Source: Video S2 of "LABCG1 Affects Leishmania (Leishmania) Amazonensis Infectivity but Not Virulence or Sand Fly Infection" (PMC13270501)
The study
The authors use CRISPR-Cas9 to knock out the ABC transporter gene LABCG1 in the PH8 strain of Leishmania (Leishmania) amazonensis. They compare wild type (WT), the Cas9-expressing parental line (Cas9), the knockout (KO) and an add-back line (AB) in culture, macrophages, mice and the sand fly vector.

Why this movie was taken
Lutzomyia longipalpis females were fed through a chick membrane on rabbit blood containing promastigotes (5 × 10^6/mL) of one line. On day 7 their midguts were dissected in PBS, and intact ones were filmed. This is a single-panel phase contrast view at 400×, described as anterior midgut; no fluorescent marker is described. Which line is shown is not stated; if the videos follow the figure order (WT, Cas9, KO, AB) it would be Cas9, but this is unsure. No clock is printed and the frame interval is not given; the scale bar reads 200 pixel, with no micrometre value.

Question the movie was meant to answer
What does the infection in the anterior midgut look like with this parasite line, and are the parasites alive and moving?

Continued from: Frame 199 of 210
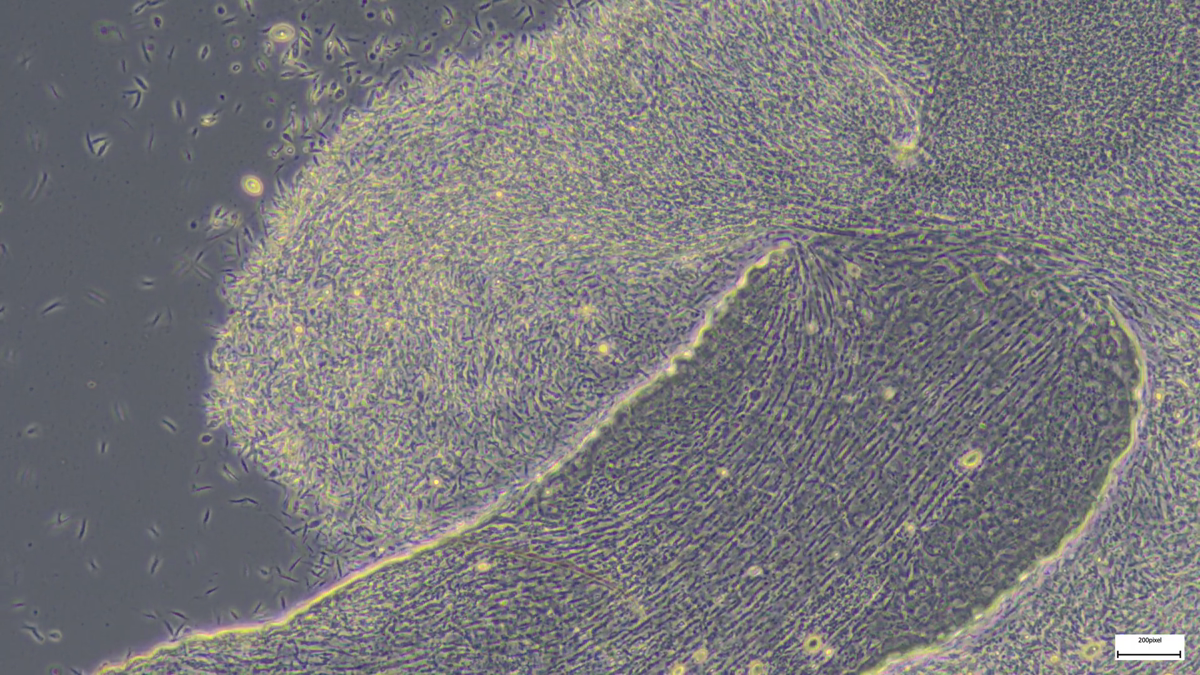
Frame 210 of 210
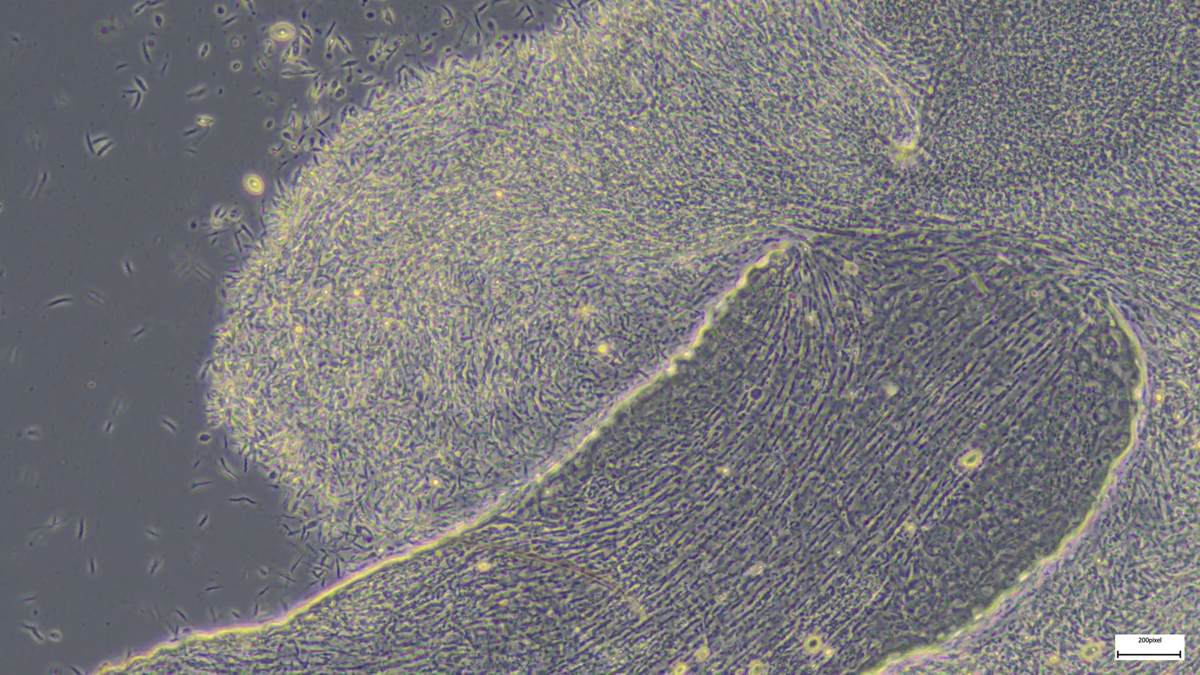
Free promastigotes end the movie still swimming. The cell that circles near the frayed edge goes outward and curls round the far side of its loop, its long axis turning along its path, while the companion that parted from it heads away on a straighter course. The neighbouring rounded body barely creeps. The stout cell passes over the compact, bright promastigote on yet another turn, and the slender cell still beside it is the tethered one, which has not left. Steady turning next to still neighbours fits pulling by each cell's own flagellum.

The packed contents are also still moving. Parasites and refractile bodies in the lobe converge on the end of the wall, and the mass beyond creeps outward without shedding cells visibly, while the gut wall does not contract. Overall, this line has established a very heavy late infection with motile free parasites. The packed cells are carried along with their neighbours, so their slow movement is not evidence of swimming. The movie cannot show whether they beat, whether they are metacyclic, or what LABCG1 contributes; that needs comparison with the other lines.

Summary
Leishmania promastigotes, flagellated cells, multiply in the sand fly gut and, in other work, move forward and pack its front end in secreted gel (PMC8396784); L. amazonensis PH8 does colonise the stomodeal valve of this fly (PMC5732482). Here, at day 7, packed cells fill a walled lobe and a spilled mass beside it, while others lie free in PBS (frame 1). Several free cells swim on curved paths throughout. One, probably the same cell, makes about three clockwise loops near the frayed edge, roughly 60 frames each, and crosses a second swimmer at about 148–158 before both swim on. Another circles a compact, stationary cell about every 48 frames, past a tethered neighbour. Anchored groups hold position.

From frame 1 to 210 the packed contents flow slowly as a material. Aligned parasites in the lobe slide toward the end of the wall, in the fast streams by three to four body lengths, and beyond it the mass moves the other way, by about one body length near the opening and less than half at the free edge. A second, slower stream runs down outside the opposite wall. The walls stay still. Frame interval is unknown, so speeds are too.

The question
The movie answers most of it. The infection is very heavy, with densely packed parasites throughout the visible lobe and spilled mass in every frame. Some free parasites are alive and swimming: they loop repeatedly beside still neighbours, two adjacent cells curve in opposite senses at 62–109, and one advances with its flagellum visible in front at 36–54. Slow drift along the edge carries the rounded bodies and loose cells there, but cannot produce these paths. Packed cells mostly keep their neighbours and are carried passively, and one large packed region is almost motionless; whether their flagella beat is not shown. Nor does the movie show developmental stage, or that this is truly anterior midgut. The line is unstated, so nothing follows about LABCG1.

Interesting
1. Lobe contents converge on the end of the wall, and those nearer it travel faster. The mass just beyond nearly doubles its speed while the rounded bodies in PBS slow down. This suggests cohesive lumen contents squeezing through an opening, perhaps under pressure from the dissection or coverslip. Fairly sure of the flow, less of the cause. Focus stacks and a known frame interval would help.

2. Parasites are clearly aligned in the lobe streams and much less so in the spilled mass. Shear in the converging flow may align them, and release may relax that order. The alignment is measured, its cause a guess. Confocal imaging of fluorescent parasites, and packing killed parasites in channels, would test whether motility is needed.

3. Free promastigotes circle, mostly clockwise in this view but some anticlockwise. In other work Leishmania tracks have no preferred handedness, which was put down to small asymmetries of cell shape (PMC8238501). The same may apply here, probably near the glass. Moderately sure; high-speed imaging of body and flagellum in cells near and far from the glass would test it.

